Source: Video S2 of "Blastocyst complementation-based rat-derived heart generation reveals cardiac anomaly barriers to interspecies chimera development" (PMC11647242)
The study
The authors inject pluripotent stem cells into mouse blastocysts lacking Mesp1 and Mesp2 (double knockout, DKO) and ask whether the injected cells can form a heart. From earlier work, Mesp1/2-DKO mouse embryos without added cells fail to develop a heart, somites and gut, and die at about E9.5.

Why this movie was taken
It belongs to the interspecies experiment. GFP-expressing rat embryonic stem cells (line rG104) were injected at E3.5 into blastocysts from crosses of Mesp1/2 double-heterozygous mice, and the blastocysts were transferred to pseudopregnant mice. The film shows one chimera of Mesp1/2-DKO genotype, dissected at E12.5. It is a single colour view that appears to be ordinary light; no GFP signal is evident in the supplied frames, so rat and mouse cells cannot be told apart by colour. No labels, clock or scale bar are visible in the supplied frames; frame interval and magnification are not stated.

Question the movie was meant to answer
Is there any movement in this embryo, and if so where and with what timing?

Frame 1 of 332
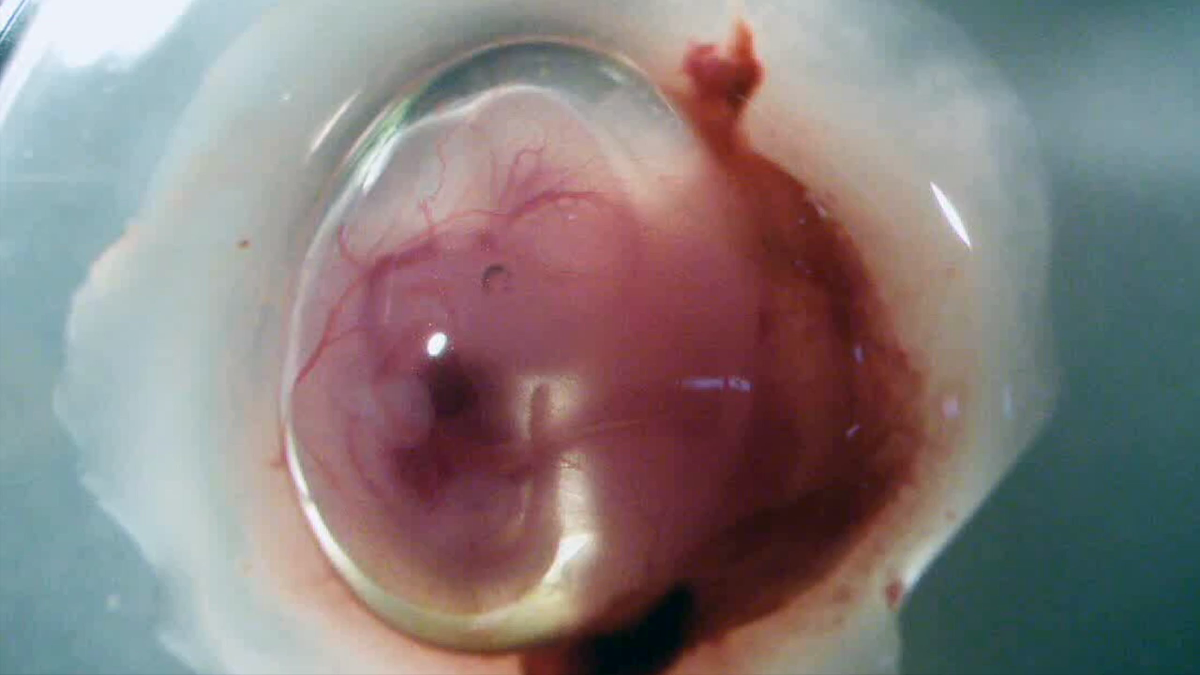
This embryo is a test of whether rat cells can supply what mouse cells lacking Mesp1 and Mesp2 cannot: the mesoderm that builds a heart. Mesp1/2 act in early mesoderm as it leaves the primitive streak; in embryos without both, mesoderm cells pile up there and no heart forms (PMC4506290). In a normal E12.5 mouse, a chambered heart drives blood through the body and out through yolk sac and umbilical vessels to the placenta, with cardiomyocytes contracting in sequence as a pacemaker's signal spreads from atria to ventricles.

Here the embryo lies inside a clear membrane that shows no vessels over the head, so it is probably amnion, surrounded by pale, opened tissue that is probably decidua or uterine wall. Branching, blood-filled vessels run within the pale dome of the head and are probably the embryo's own head vessels. The dark red crescent to one side is probably placenta or blood shed during dissection. Blood formation and vessel growth have gone well beyond the early failure expected of the knockout. A dark red patch deep in the body could be heart, liver or pooled blood.

Blood-filled vessels do not prove present flow, and one still frame cannot show beating. A local, repeated contraction would be the evidence; drift of the whole embryo would not. The frame also cannot say which cells are rat.

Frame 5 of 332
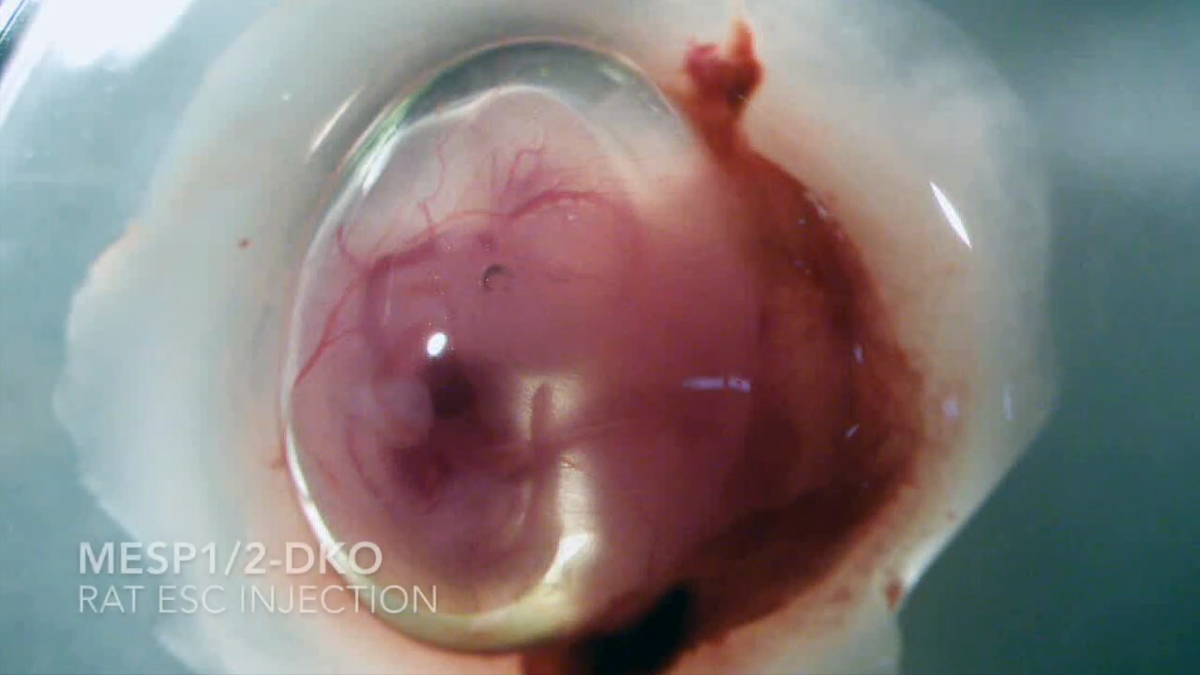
The blood-dark organ deep in the trunk is almost still over these five frames, as a full heart would be just before it ejects. Its dark core, next to the pale limb-like paddle, pales very slightly, while its margin on the far side stays dark and broad until the last frame, when that margin just begins to lighten. Changes this small cannot yet be called a beat, but they sit in one organ while the surrounding tissue holds still. The other change is a caption fading in, which identifies this as the Mesp1/2-DKO embryo injected with rat ESCs.

In normal embryos, the ventricle is stretched widest at the end of filling, after the atrium has emptied into it, and holds that shape while excitation passes slowly through the atrioventricular canal. That would fit a pale core beside a full margin. Cooling after dissection would lengthen the delay. With the frame interval unknown, five frames cannot separate such a pause from a resting or stopped heart.

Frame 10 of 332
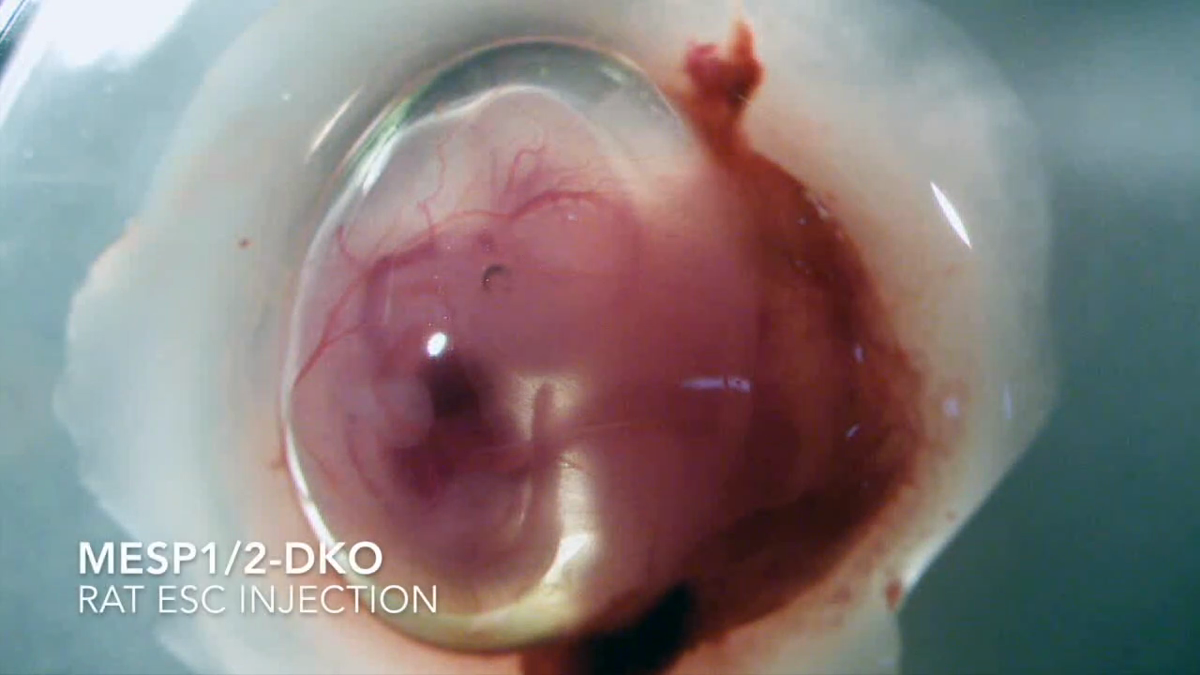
The heart contracts. Over these frames the dark margin on the side away from the limb-like paddle draws back and lightens, as expected of a ventricle pushing out its blood, while the core beside the paddle darkens again after its slight paling. The lightening core followed by the lightening margin suggests an atrium next to the paddle and a ventricle beyond it, though the chambers are identified only by position and timing.

The slender tail, whose tip lies just beyond this margin, swings away from the body as the margin recedes. The retreating heart is therefore not dragging it along. A pressure pulse reaching the arteries of the tail and cord, which cross at this point, would straighten and lift it, so the stroke probably ejects blood and does not just deform the heart wall. The paddle beside the heart and the pale tissue around the embryo stay in place, which rules out drift of the whole specimen.

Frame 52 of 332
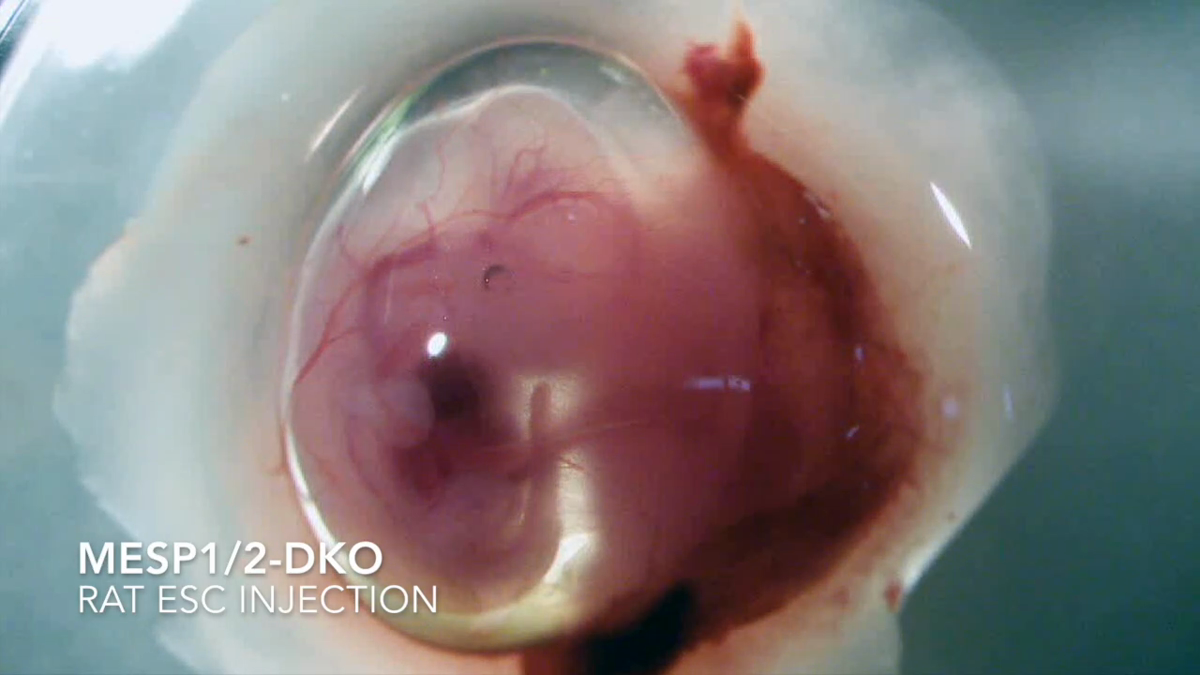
The heart finishes its stroke and refills. The presumptive ventricle's margin is palest around frame 18, stays so until about frame 24, and is half dark again by frame 32; by frame 52 it has nearly regained its resting shade. The tail tip reaches its furthest point at about frame 15, displaced by roughly a quarter of its own width, and springs back before the ventricle refills. That order fits a brief arterial pulse followed by slower relaxation, in which cardiomyocytes return calcium to the sarcoplasmic reticulum and blood enters passively. The head also darkens faintly during the stroke and clears afterwards, as tissue would if blood were pumped into it.

The trunk's dark region is probably two organs: the darker upper part beside the forelimb-like paddle is the beating heart, and the redder part below it, which does not take part in the stroke, sits where the liver should be. A curled tail, a cord-like band running toward the placental side and a small dark crescent that may be retinal pigment complete the layout. Such a body plan is well beyond the knockout's expected arrest, though it does not show which cells are rat.

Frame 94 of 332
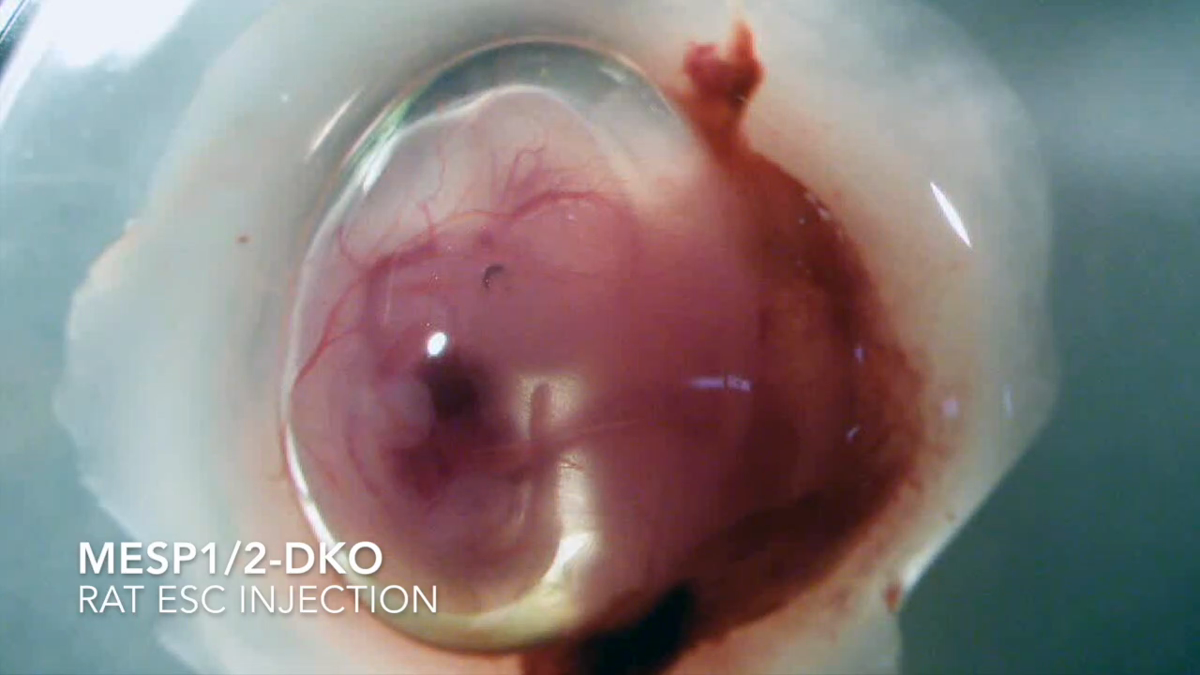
The heart rests between beats for almost this whole interval. The presumptive ventricle's margin only darkens very slowly, as a relaxed chamber would while venous blood trickles in, and the core beside the paddle stays at its darkest. No contraction intervenes for more than 40 frames, so pauses occupy much of this heart's cycle. A heart near body temperature at E12.5 beats about 125 times a minute (PMC3951091, PMC3229565). A long pause would fit a pacemaker slowed by cooling after dissection, or by falling oxygen, but the frame interval is not stated.

The limb-like paddle, tail and cord-like band also hold still. The tail does not move on its own while the heart rests, which supports reading its earlier swing as passive and driven by the pulse, not as a muscle twitch. In normal mice, spontaneous trunk and limb movements are only beginning at around E12.5, and they need motor nerves to reach the new muscle, so this quiet says little about the embryo's health.

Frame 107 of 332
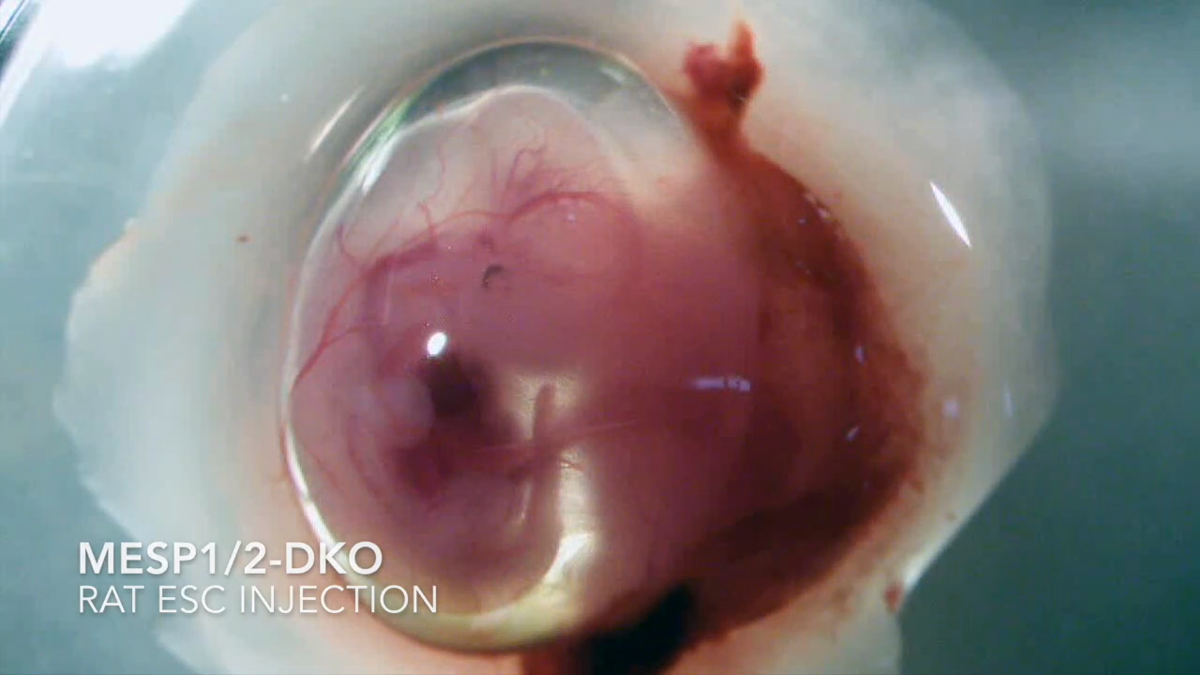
The heart beats again, and this time the sequence from atrium to ventricle can be followed. From about frame 95 the dark core beside the limb-like paddle pales as the neighbouring margin darkens and bulges toward the tail, most strongly at about frame 99: blood is probably moving from a contracting atrium into a ventricle that is still relaxed. The margin then lightens sharply, passing halfway at about frame 106, as the ventricle ejects. The delay from atrial onset to that point is about 10 frames. In normal embryos, slowly conducting muscle of the atrioventricular canal provides such a delay.

The blood vessels of the head respond too. Their branches and the wide trunk toward the neck darken during the atrial phase, before the ventricle fires, so they are probably veins: a contracting atrium briefly dams returning blood or pushes some back. As the ventricle ejects, the tail tip swings away from the body and the root of the cord darkens, as if arterial blood had reached both. The previous ventricular stroke came about 94 frames earlier.

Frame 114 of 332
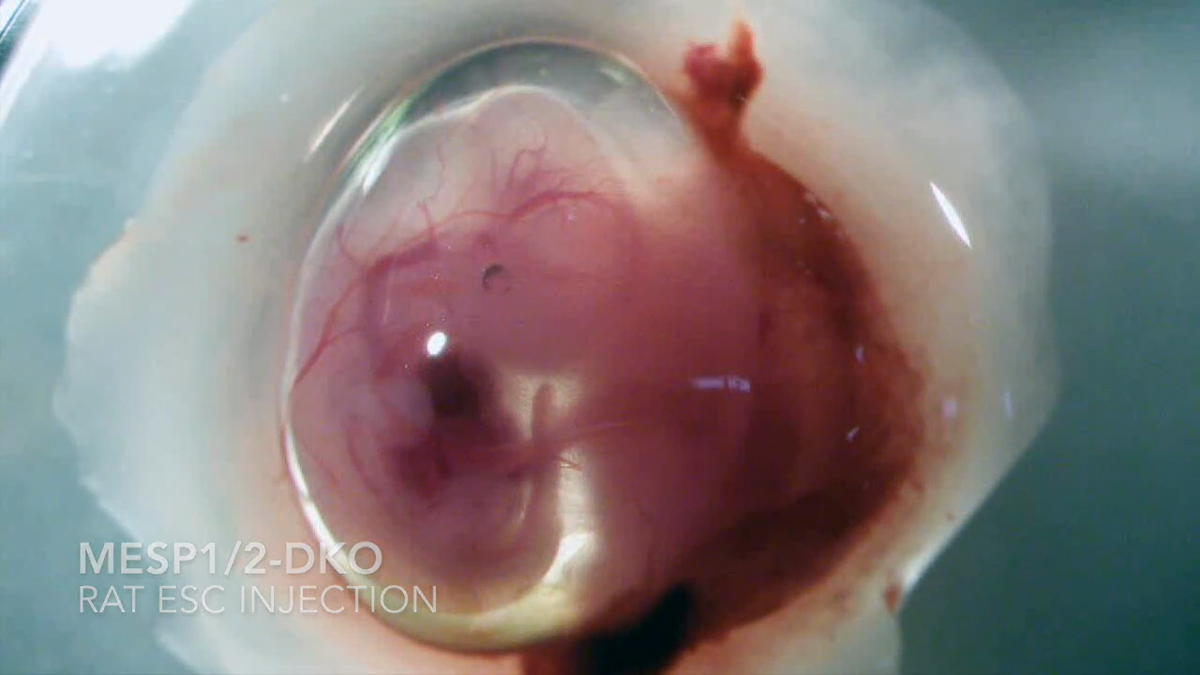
The ventricle completes its ejection. Its margin goes on lightening until about frame 113 and the dark edge has retreated from its fullest position by roughly a tenth of the dark patch's width. The tail tip is furthest out at about frame 109 and is already swinging back by frame 114, while the ventricle stays contracted. The arterial pulse therefore probably peaks during the fast part of ejection and then runs off into the tissues. Head and flank are slightly darker throughout, which fits blood delivered to the body. The core beside the paddle has returned nearly to its resting shade, as an atrium would if it were refilling while the ventricle is shut.

The eye-like crescent keeps its place and incomplete outline. In normal mice, retinal pigment epithelium begins making melanin at around E11, so pigment here would mean development continued well past the knockout's usual death at about E9.5. That epithelium comes from neuroectoderm, not Mesp1-lineage mesoderm, so its survival is indirect evidence of adequate circulation, now joined by a heart seen to pump.

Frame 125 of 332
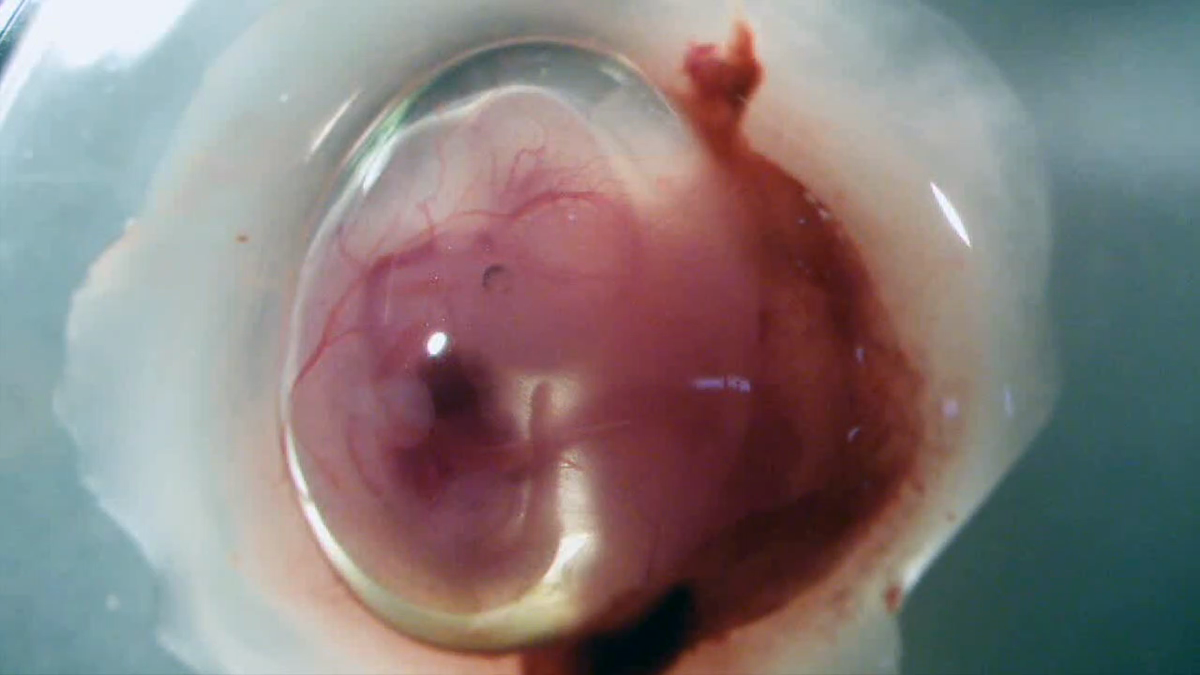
The ventricle relaxes and starts to refill. Its margin holds pale until about frame 118, then darkens again and is halfway back near frame 125. The tail tip has almost swung home well before this, and the cord's root is losing the extra darkness it gained during ejection. The ventricle's paling and its recovery are both gradual, with a plateau between, as expected of a muscle held in contraction by a long action potential and then relaxing as calcium is pumped away. Cooling slows both steps.

The redder part below the heart keeps its outline and takes no part in the stroke, which suits the guess that it is liver. In normal mice at this age, the liver is reddened by blood-filled sinusoids and by erythroid cells maturing there, having been seeded by blood progenitors that arrive through the circulation. Its redness would then record earlier blood flow, although pooled blood could look the same, and it does not show whether the heart's muscle is rat.

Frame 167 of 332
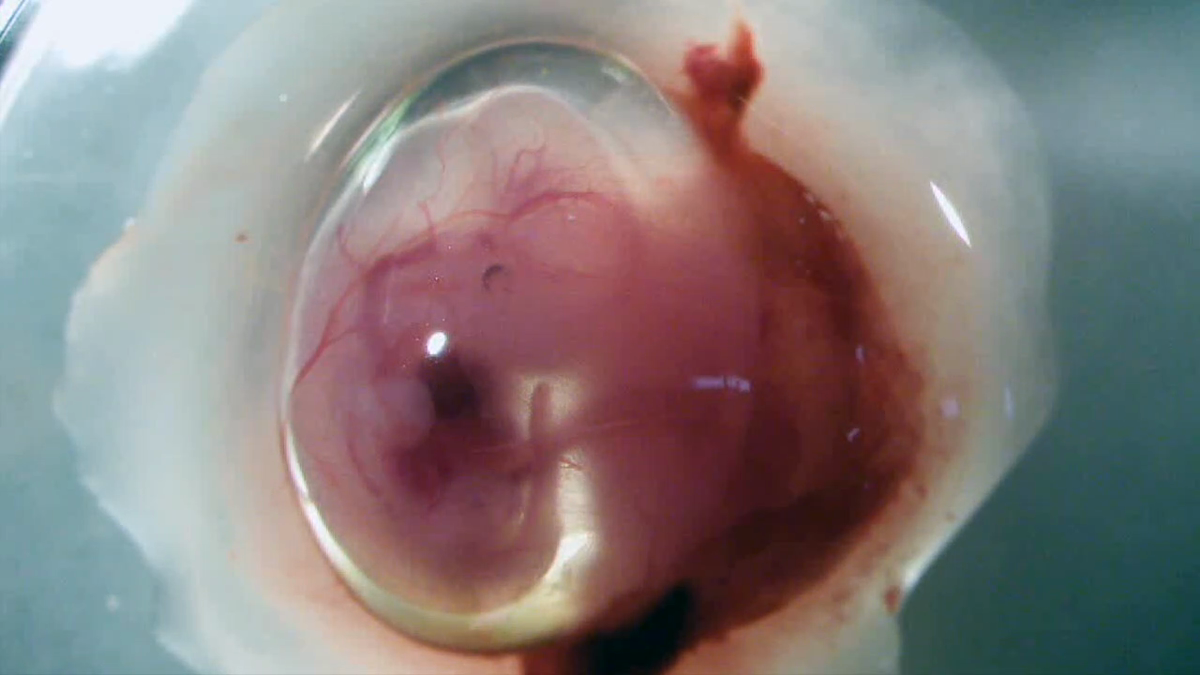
The ventricle fills slowly and the heart then rests. Its margin darkens quickly up to about frame 140 and more and more slowly after that, the usual course of passive filling as the chamber stretches and the pressure driving blood into it falls. The core beside the limb-like paddle stays dark, as a filled atrium would. The tail and paddle are motionless, so this is a genuine pause between beats and no new contraction begins before the end.

The cord-like band stays continuous from the belly toward the placental side. If it is the umbilical cord, its vessels come from allantoic mesoderm, which belongs to the epiblast lineage. In other chimeras, injected pluripotent cells contribute to the embryo proper but hardly to most placental tissues (PMC6191448). Rat cells could therefore have helped build both heart and cord vessels, while the trophoblast is probably mouse. This view cannot test that split. The darkening at the cord's root with the preceding stroke fades in this interval, which suggests that its vessels carry the heart's pulse.

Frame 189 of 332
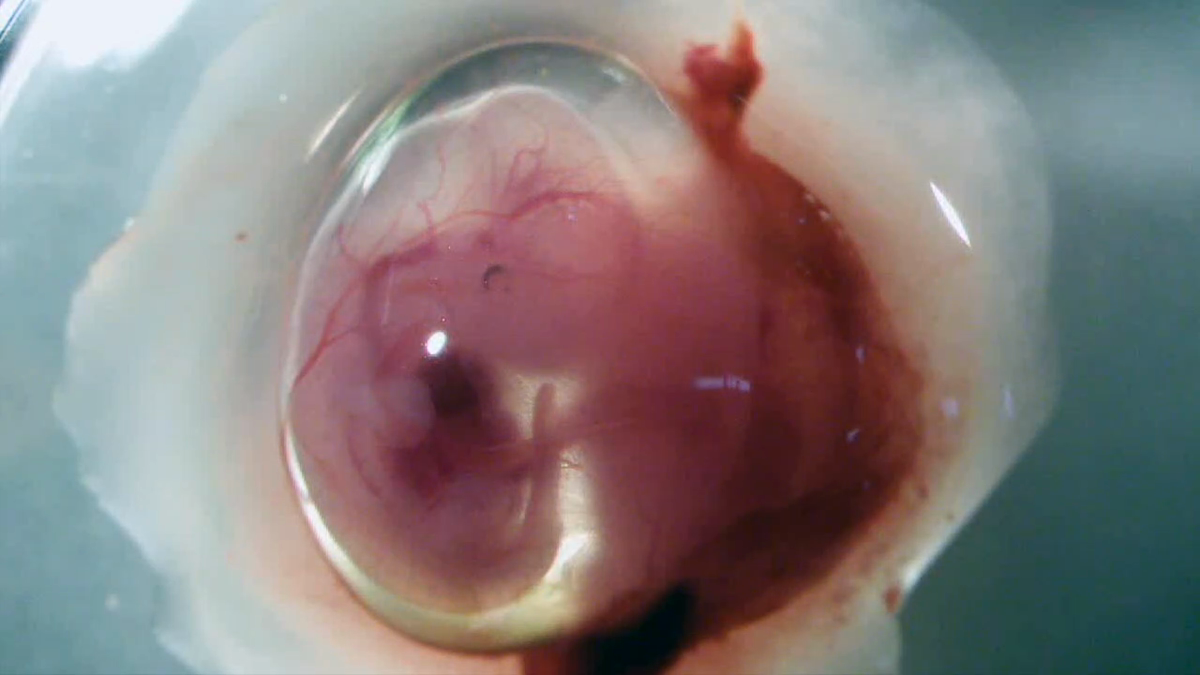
The heart beats a third time, in the same order. From about frame 174 the presumptive atrium pales and the ventricle's margin darkens toward the tail, and the head veins darken with it; from about frame 181 the margin lightens as the ventricle ejects, and it is still pale at the end. The tail tip swings outward with ejection, furthest at about frame 188. This stroke follows the last by about 80 frames, compared with 94 before, so the pacemaker is firing repeatedly but not perfectly evenly. Every atrial contraction has been followed by a ventricular one, so conduction between the chambers appears intact.

Since embryos without Mesp1/2 fail completely to form cardiac mesoderm (PMC4506290), the beating muscle is probably largely rat. In rat-into-mouse chimeras made without this deficiency, rat ES cells gave only about 13% of the heart at E14 to E15 (PMC6191448), so a predominantly rat heart would show how much an empty niche favours the donor. That remains an inference, since the view does not distinguish the species.

